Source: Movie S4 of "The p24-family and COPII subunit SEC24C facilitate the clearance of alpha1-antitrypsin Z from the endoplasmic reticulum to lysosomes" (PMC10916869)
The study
The authors follow ATZ, the misfolding Z mutant of the secreted protein alpha-1-antitrypsin, in cultured mammalian cells. They ask how it is handled in the endoplasmic reticulum (ER) and which proteins take part, using live imaging, drugs, knockdown and pull-downs.

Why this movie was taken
It accompanies a similar movie in which the fluorescent tag is on the other end of ATZ, to check whether tag position matters. Normal rat kidney (NRK) cells were co-transfected with VEN-ATZ (green; Venus on the N-terminal end of ATZ, with a signal sequence that directs it into the ER) and SEC23-mCherry (magenta; a COPII coat protein used to mark ER exit sites). Cells were treated with brefeldin A plus nocodazole, a combination used to interfere with export from the ER. Spinning-disk confocal, single panel, one image every 5 min, with the clock printed from 0 to 90 min. No scale bar is visible in the two frames checked.

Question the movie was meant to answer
How are VEN-ATZ and SEC23-mCherry distributed relative to each other during the treatment, and does this change over time?

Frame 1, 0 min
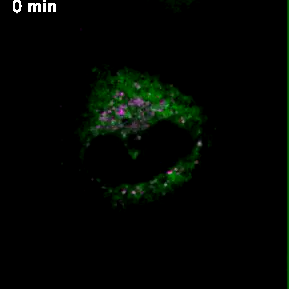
This NRK cell is making a secretory protein that folds badly. VEN-ATZ is delivered into the ER lumen by its signal sequence, where chaperones retain much of it. In other work, the Z mutant is slow to leave, can polymerise and is partly degraded. Cargo that does leave is collected at ER exit sites, where the COPII inner coat, SEC23–SEC24, assembles on the membrane and cycles on and off the cytosol. Brefeldin A blocks Arf1 activation, and so COPI recruitment and ER-to-Golgi traffic, while nocodazole removes the microtubules along which carriers move. The test is whether ATZ then gathers at, beside or away from exit sites.

At 0 min VEN-ATZ fills the cytoplasm as a fine, uneven mesh, as expected for ER, and is excluded from a deeply lobed nucleus, or two touching nuclei. SEC23-mCherry is already in discrete spots, crowded into larger patches on one side of the nucleus, probably near the Golgi region, with others scattered along the opposite rim. Many small spots carry both signals, but the largest SEC23 patches hold comparatively little ATZ. At this resolution, overlap could mean cargo inside an exit site or simply ER next to it. How far the drugs have acted by now cannot be judged from one frame.

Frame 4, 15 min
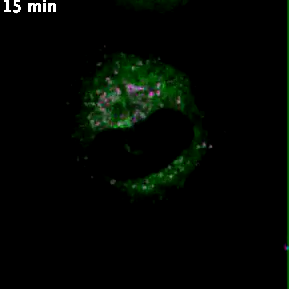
SEC23 stays assembled at exit sites under the drugs, which fits COPII recruitment depending on Sar1, a GTPase brefeldin A does not block. What changes is the arrangement: the crowded SEC23 patches beside the nucleus loosen over the first 10 min into more separate spots, and by 15 min these surround a SEC23-poor centre containing VEN-ATZ, although one large SEC23-rich patch remains. Loss of microtubules and of Golgi organisation probably releases this clustering, but neither is labelled here.

ATZ is also starting to gather where SEC23 is. The pixel correlation between the two proteins climbs from about 0.4 to 0.7 in 15 min, and the share of ATZ spots that coincide with a SEC23 spot rises from 60% to 80%, against about 34% expected by chance. That suggests cargo collecting where onward transport has stalled, while most ATZ remains in the ER mesh. Total mCherry signal does not fall, so bleaching does not explain the change, though the outline and nuclear profile shift and a changed focal plane could contribute. A bright ATZ patch has also appeared in the indent of the nuclear edge, probably dense perinuclear ER. Overlap still does not show that ATZ is inside the COPII-coated membrane.

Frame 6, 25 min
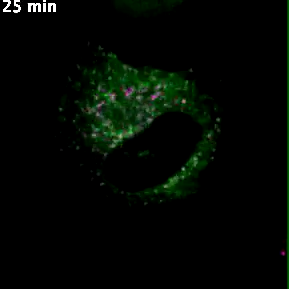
SEC23 keeps dispersing into small exit-site spots, and many still carry VEN-ATZ. Of the SEC23-rich patches beside the nucleus, two stay prominent at 20 min but are smaller and less intense by 25 min, and the ring of spots around the SEC23-poor centre becomes less distinct. Double-labelled spots are spread through the cytoplasm, with more now in the thin margin beyond the visible ER mesh. Without microtubules, exit sites probably persist locally while carriers cannot be gathered centrally. The match between the two proteins tightens a little further, but most ATZ remains in the mesh, so any concentration at these sites is partial. Total mCherry signal has not dropped, so the patches are breaking up or mixing with cargo rather than simply fading.

The cell also changes shape, mostly between 20 and 25 min, when one margin draws in to a concave edge while the ER-filled area as a whole keeps growing, to about 20% above the start. In other cells, nocodazole releases GEF-H1, activates RhoA and makes cells round up and shrink (PMC7399486). RhoA-driven contractility could explain the local retraction, but not the overall spreading. The smooth, continuous nuclear profile now favours one lobed nucleus, and the ATZ streak inside it is probably ER within an envelope fold.

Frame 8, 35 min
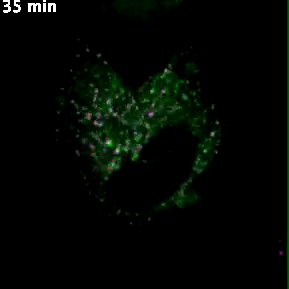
The cell pulls in one margin while its exit sites stay assembled. The concave margin deepens slightly by 30 min, then draws in sharply to a V-shaped notch between two lobes by 35 min. The nucleus is displaced away from it, and the cytoplasm on its far side thins. The cell as a whole is not shrinking: its ER-filled area holds steady, about 30% larger than at the start. This is local retraction within a spreading cell, probably actomyosin pulling where microtubule support is gone, though neither is labelled. ER and exit sites move with the cell body, so most individual spots cannot be followed reliably.

SEC23 breaks up further: the two prominent patches are now small spots scattered through both lobes, and about nine in ten ATZ spots now coincide with SEC23. The ATZ mesh grows fainter between spots, which stand out more. Total Venus signal is no lower than at the start, so bleaching is not the main reason; ATZ is probably concentrating at these sites, while thinning of the spread cell dilutes the mesh and could exaggerate the effect. Near the nucleus, a few ATZ-rich spots lie directly beside SEC23 spots. They could be cargo-filled membrane next to the coat, but movement between channel exposures could produce the same offset.

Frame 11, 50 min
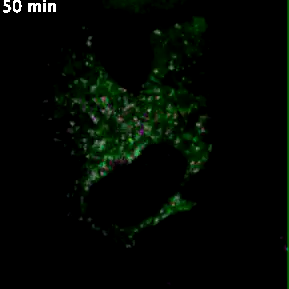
VEN-ATZ is increasingly held at the exit sites while the cell reshapes around them. The match between ATZ and SEC23 reaches its highest level of the movie so far, a correlation near 0.8 at 40–45 min against 0.4 at the start. ATZ in small spots now makes up nearly half of its signal, up from about a third at 0 min, and the mesh between them is dimmer. Part of that dimming is the cell spreading thinner, so how far the ER has truly drained is uncertain. One SEC23-rich spot near the nucleus stays relatively poor in ATZ and shifts with the nucleus between 35 and 50 min, so mixing is incomplete.

The ATZ patch in the nuclear edge facing the notch, present since 15 min, widens by 45 min into a brighter band with SEC23-rich patches beside it, and the band remains at 50 min. This is probably perinuclear ER, perhaps compressed or retaining more ATZ; new export from the nuclear envelope cannot be inferred.

One lobe lengthens abruptly by 40 min and reaches further by 50 min, carrying ER and double-labelled spots, while the nucleus moves away from the notch. The floor of the notch barely moves now, so it deepens because the lobes protrude around it, probably driven by actin, which is unlabelled.

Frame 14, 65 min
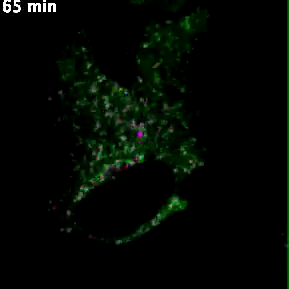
Exit sites remain assembled after more than an hour of treatment: many SEC23 spots through the central cytoplasm and lobes still overlap VEN-ATZ, while ATZ also persists in a thin ER mesh. After its earlier rise the overlap has levelled off, neither climbing nor resolving, as expected if cargo is held around stalled exit sites, although ER lying beside them could look similar.

The SEC23-rich focus near the nucleus becomes compact and more intense by 60 min and persists at 65 min, with little ATZ. It could be a cluster of exit sites short of this cargo or a SEC23-mCherry aggregate. It travelled with the nucleus until 50 min, but now stays almost in place while the nuclear edge recedes, so it is not fixed to the nucleus. Other SEC23-rich spots flare along that edge at 60 min and mostly fade by 65 min, leaving a weak SEC23-rich stretch that was already there at 50 min.

The cell is near its most spread, with an ER-filled area about 70% larger than at the start. The nucleus continues away from the notch. Behind it, a small cytoplasmic spike retracts between 60 and 65 min, while the longer lobe broadens, consistent with ongoing, probably actin-driven remodelling.

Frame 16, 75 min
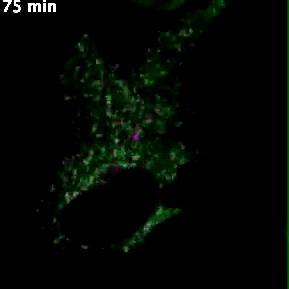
Exit sites still hold SEC23 at 75 min, and many scattered spots still overlap VEN-ATZ while a fainter ER mesh persists. The overall pattern has reached a near-steady state: ATZ neither leaves the SEC23 spots nor clears further from the mesh. That fits continued COPII assembly with onward transport blocked, although ER beside exit sites could still account for some overlap.

The compact SEC23-rich, ATZ-poor focus persists at about the same size. It is some 20% less intense than at 65 min, but mCherry across the cell dips by a similar amount, so the focus is long-lived and neither growing nor clearly dissolving. A second SEC23-rich patch stays against the nuclear edge and drifts with it.

The longer lobe extends quickly by 70 min, its tip leaving the field, then narrows by 75 min into a thin process that still carries ER and double-labelled spots. The nucleus shifts away from that lobe, and the cytoplasm at its side thins until a gap in signal opens. Protrusion and contraction are probably acting together, with the ER and its exit sites carried along.

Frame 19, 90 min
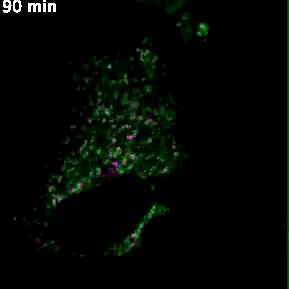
The cell withdraws its long process while its exit sites stay assembled. Between 75 and 80 min the process collapses back to the cell body, leaving two separate pieces of ATZ-containing material, one compact and bright. The true tip had been outside the field, so this may be the retracting end coming back into view. Between 80 and 90 min the bright piece moves toward the cell by about a third of a nuclear length, which favours a retraction bulb still pulled by a thin, unseen tether over an abandoned remnant; another cell's edge remains possible. The notch becomes shallow by 80 min, because the process has gone and because the floor of the notch moves outward again. Losing adhesion under actomyosin tension would explain so fast a collapse.

SEC23 and ATZ still overlap in many spots throughout the cytoplasm at 90 min, with the rest of ATZ in the thin mesh. SEC23-rich exceptions also persist: the older focus holds to 85 min and shrinks by 90 min, the patch at the nuclear edge broadens by 85 min, and a compact focus appears beside it at 90 min. My "near-steady state" therefore describes the overall overlap, not these local coat clusters. Across the movie, ATZ first gathers at SEC23 spots and then stays, which fits cargo held at or beside stalled exit sites, but this resolution cannot place it inside COPII-coated membrane.

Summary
VEN-ATZ enters the ER lumen, where its misfolding slows release, while SEC23 assembles on exit sites that normally pass cargo toward the Golgi. Brefeldin A blocks Arf1 activation and COPI recruitment but spares Sar1, so the COPII coat can persist; nocodazole removes the tracks that gather carriers centrally. At 0 min ATZ filled an ER mesh, and SEC23 crowded into patches beside the nucleus that held comparatively little ATZ. These patches loosened by 10–15 min and had mostly become scattered spots by 35 min. Over the same period ATZ gathered at SEC23: their correlation rose from about 0.4 at 0 min to 0.7 at 15 min and 0.8 at 40–45 min, then levelled off to 90 min. ATZ in spots grew from about a third to about half of its signal while the mesh dimmed but never emptied, as expected if onward transport is stalled. A few SEC23-rich, ATZ-poor foci stood apart, notably from 55 to 90 min. Meanwhile the cell spread to about 70% more area by 65 min even as it reshaped: one margin became concave by 25 min and notched by 35 min, a lobe extended between 40 and 75 min, and its process collapsed by 80 min, probably through actin-driven protrusion and contraction.

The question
Largely answered for this cell. VEN-ATZ occupies the ER mesh throughout and becomes increasingly concentrated with SEC23 during the first 40–45 min; the overlap then persists without a further rise. By 35 min about nine in ten ATZ spots coincide with SEC23, against about four in ten expected by chance and six in ten at 0 min. The companion movie, with the tag on the other end, shows the same direction: overlap rises there too, from about 0.3 to 0.6–0.7, more slowly. Tag position therefore does not seem to decide whether ATZ gathers at these sites, although each movie is one cell. Neither signal falls below its starting level during the rise, so bleaching does not explain it. Spreading thins the mesh and may exaggerate the spots, and focal shifts remain possible. The movie does not place ATZ inside COPII-coated membrane, because ER lying beside an exit site would look similar, and with no untreated control the change cannot be firmly attributed to the drugs.

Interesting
First, compact SEC23-rich, ATZ-poor foci appear late. One travels with the nucleus until 50 min, brightens by 60 min and lasts to 85–90 min; another appears at 90 min. They could be exit-site clusters lacking this cargo, or mCherry aggregates. I am confident they are present, but unsure what they are. Endogenous SEC31 and Sec16 staining, with SEC23 photobleaching recovery, would separate active coat from aggregate.

Second, ATZ brightens along the nuclear edge facing the main cytoplasm, as a patch by 15 min that widens to a band by 45 min, with SEC23-rich patches beside it. This may be ER compressed by the shifting nucleus, or local ATZ retention; confidence is low. An inert ER-lumen marker imaged in z-stacks would show whether ATZ is enriched beyond ER volume.

Third, the lobe extends and then collapses within about 5 min, leaving ATZ-containing material that afterwards moves toward the cell, as a tethered retraction bulb would. Microtubule loss may raise RhoA contractility through GEF-H1, but in other cells that rounds and shrinks them (PMC7399486), whereas this one spreads for an hour. The collapse is clear, the cause speculative, and the material could belong to another cell. Single-drug controls, ROCK inhibition and a membrane marker would test this.

